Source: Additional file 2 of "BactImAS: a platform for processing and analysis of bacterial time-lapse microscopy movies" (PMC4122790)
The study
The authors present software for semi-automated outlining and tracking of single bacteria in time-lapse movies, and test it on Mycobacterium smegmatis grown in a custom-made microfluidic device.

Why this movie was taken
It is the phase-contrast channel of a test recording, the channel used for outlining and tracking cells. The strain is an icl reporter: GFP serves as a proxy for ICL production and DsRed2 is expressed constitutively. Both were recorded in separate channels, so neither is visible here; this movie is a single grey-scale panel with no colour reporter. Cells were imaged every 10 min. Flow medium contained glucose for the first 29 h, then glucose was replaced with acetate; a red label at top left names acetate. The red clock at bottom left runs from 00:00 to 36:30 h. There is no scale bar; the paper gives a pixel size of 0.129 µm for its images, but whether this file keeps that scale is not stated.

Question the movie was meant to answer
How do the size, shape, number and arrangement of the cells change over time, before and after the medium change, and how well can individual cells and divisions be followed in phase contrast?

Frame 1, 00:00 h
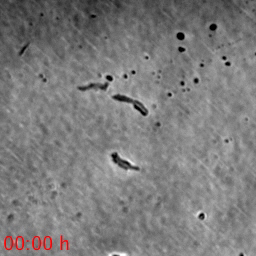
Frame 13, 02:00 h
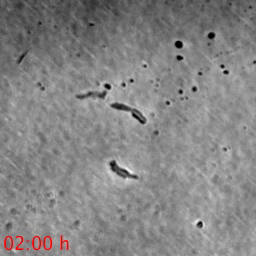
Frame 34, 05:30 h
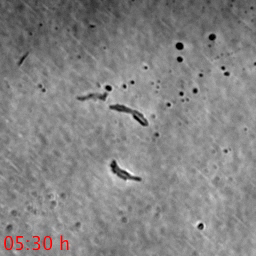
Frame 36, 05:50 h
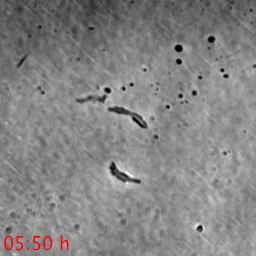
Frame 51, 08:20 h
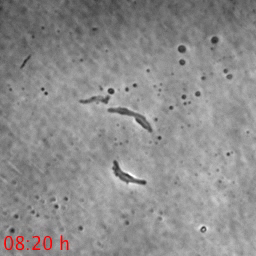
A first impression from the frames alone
The first three separations fall at the starting rod's notch and at the two places where its original poles had been. Using a nearby round body to cancel drift, I compared positions by eye on the contact sheets. The first step (about 14:10-14:30) sits at the notch already present at 00:00. The second (about 15:30) sits at the far end of the slab, where one tip lay at 00:00. The third (about 20:30) sits close to where the other tip lay. All three agree within roughly a cell width. The original body thus splits at a pre-existing mark, and the newly built polar extensions are cut off near the old/new wall boundaries. Simple geometry could do this: a rod that doubles by equal bipolar growth has its old poles at its quarter points. However, the third separation came about five hours after the second, when its cell was much longer and probably no longer centred on that site. That would fit division sites fixed early by envelope landmarks, as reported in other mycobacterial work where divisions follow surface troughs. The notch could also be an old, unseparated septum.

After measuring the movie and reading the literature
First splits near starting ends; cause left open
In one growing mycobacterial rod, two of the first three splits fall on the starting notch and one starting end and the third falls near the other end, but this is also what mid-cell division of tip-growing halves would give, and the movie cannot tell that from an inherited mark.

What cannot be tested comes first: there is no septal or wall-age marker, so neither the moment nor the cause of site choice is visible. Only positions and visible separations are.

Positions: in this one rod, 2 of 3 first splits match the starting marks tightly. The first is 0-1.5 px from the notch, the second 0-2 px from the starting right tip. The third is 3-6 px from the starting left tip, against an apparent cell width of 3.45 px, so it is borderline. Before the first split both halves lengthen only at their outer ends.

The reader favoured sites fixed early because the third split came five hours after the second, in a long cell. That argument is weak. Visible separation is not septum formation. The authors divide the left half at frame 92, the same frame as the right half, and in 3 of 4 divisions where I have both times, marking precedes separation by about 4 to 5.5 h; the right half has no delay. The marks are by hand and may use hindsight.

Simple geometry places the splits well. The left midpoint crosses 51.5 at about frame 73 and the right midpoint crosses 88.5 at about frame 83. But at the marked divisions the sites lie at 0.37-0.43 of length from the newer pole in 4 of 4 cells, so mid-cell placement requires septa earlier than marked. My evidence for an early left septum is poor: under a two-sided test the red dip exceeds all control positions in 2 of 5 blocks from frame 71 and not in the last three. The notch dip is much stronger before it splits, in line with an old septum there, though a bend could produce it.

I tried to separate the two explanations with the next generation. With birth at frame 92, the two cells miss their birth tips by 14 and 7-8 px; with birth at frame 80 they miss by 6 and 0.2 px. The test therefore decides nothing: with growth at one end, mid-cell and old-tip rules nearly coincide.

Mid-cell septa, unequal tip growth and separation 160 min later are already described in M. smegmatis, as are siblings that look undivided and fast snapping. Inherited surface landmarks are also reported, as cited there. The source paper notes that division often precedes constriction. I favour ordinary geometry plus late separation at about 0.65 and leave the landmark reading open at about 0.2. Many restarting cells with pulse-labelled wall and a septal marker are needed.

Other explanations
1) Site fixed by an inherited envelope mark or the old/new wall junction: about 0.2. For: at frame 92 sites 2 and 3 lie closer to the frame-1 tips (0-2 and 3-6 px) than to the midpoints (3.0 and 6.5-9.5 px). Against: no direct evidence. My intended test does not refute it: with birth at the authors' frame 92, next sites miss the birth tips by 14 px (left-left) and 7-8 px (right-right), but with birth at frame 80 the misses are 6 and 0.2 px, and at frame 70 they are 0.5 and 5.2 px. With one-ended growth both rules predict nearly the same place. 
2) Notch already a septum at the start (compatible with either): about 0.7. DsRed2 dip, two-sided, is 0.059 (control maximum 0.048), 0.158, 0.177 and 0.139 (control maxima -0.005, 0.013, -0.039) over frames 41-76. Against: a bend or thinning would also do this, the dip fades to 0.024 (below the control maximum 0.040) in frames 83-91, around the split, and the authors mark this division only at frame 59. 
3) Splits placed by bends or contacts rather than septa: about 0.1; the notch is a bend, the left site nearly straight. 
4) Drift: excluded at 1-2 px for splits 1 and 2; overlap blurs split 3.

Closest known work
PMC3438161 (opened, passages), nearest: in M. smegmatis the septum forms within the central 20%, unequal daughters come from later unequal tip growth, and separation was not seen until 160 min after septal condensation (n = 10). Same: late, off-centre visible splits. Differs: septal marker; no comparison with starting poles; shorter delay than the 4-5.5 h between mark and split here. 
PMC6978421 (opened, passages): immobile surface landmarks, new-pole growth lag, siblings that look undivided optically, and a citation to Eskandarian 2017 for landmarks marking division sites up to two generations ahead. That supports rival 1 as a real mechanism. Eskandarian 2017 was not found or read. 
PMC4999543 (opened, passages): fast V-shaped or straight separation after septation in M. smegmatis. 
Left as new: only the measured coincidence in one restarting rod.

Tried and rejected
Withdrawn from my first draft: (i) the second-generation 'refutation', because it hinges on the assumed birth frame; (ii) the 0.13 DsRed2 dip as evidence for an early septum, which fails the stricter control in the late blocks; (iii) one shared proportion as decisive: four cells, hand-marked times. Sequential phase correlation jumped near frame 35 and was replaced by bead tracking. Offset-gradient timing was dominated by fixed body shape: the left value is 54.5 from frame 2, so 54.5 may partly be body shape rather than the new pole. Texture-lag immobility test failed for the left body. Left-left physical separation near frames 144-154 is blurred by contact and unused. Second-generation DsRed2 dips at frames 101-118 are 0.039-0.073 against control maxima of 0.033-0.055, not clear. GFP was viewed only. Three literature searches did not return the wave-trough or non-medial septum papers.

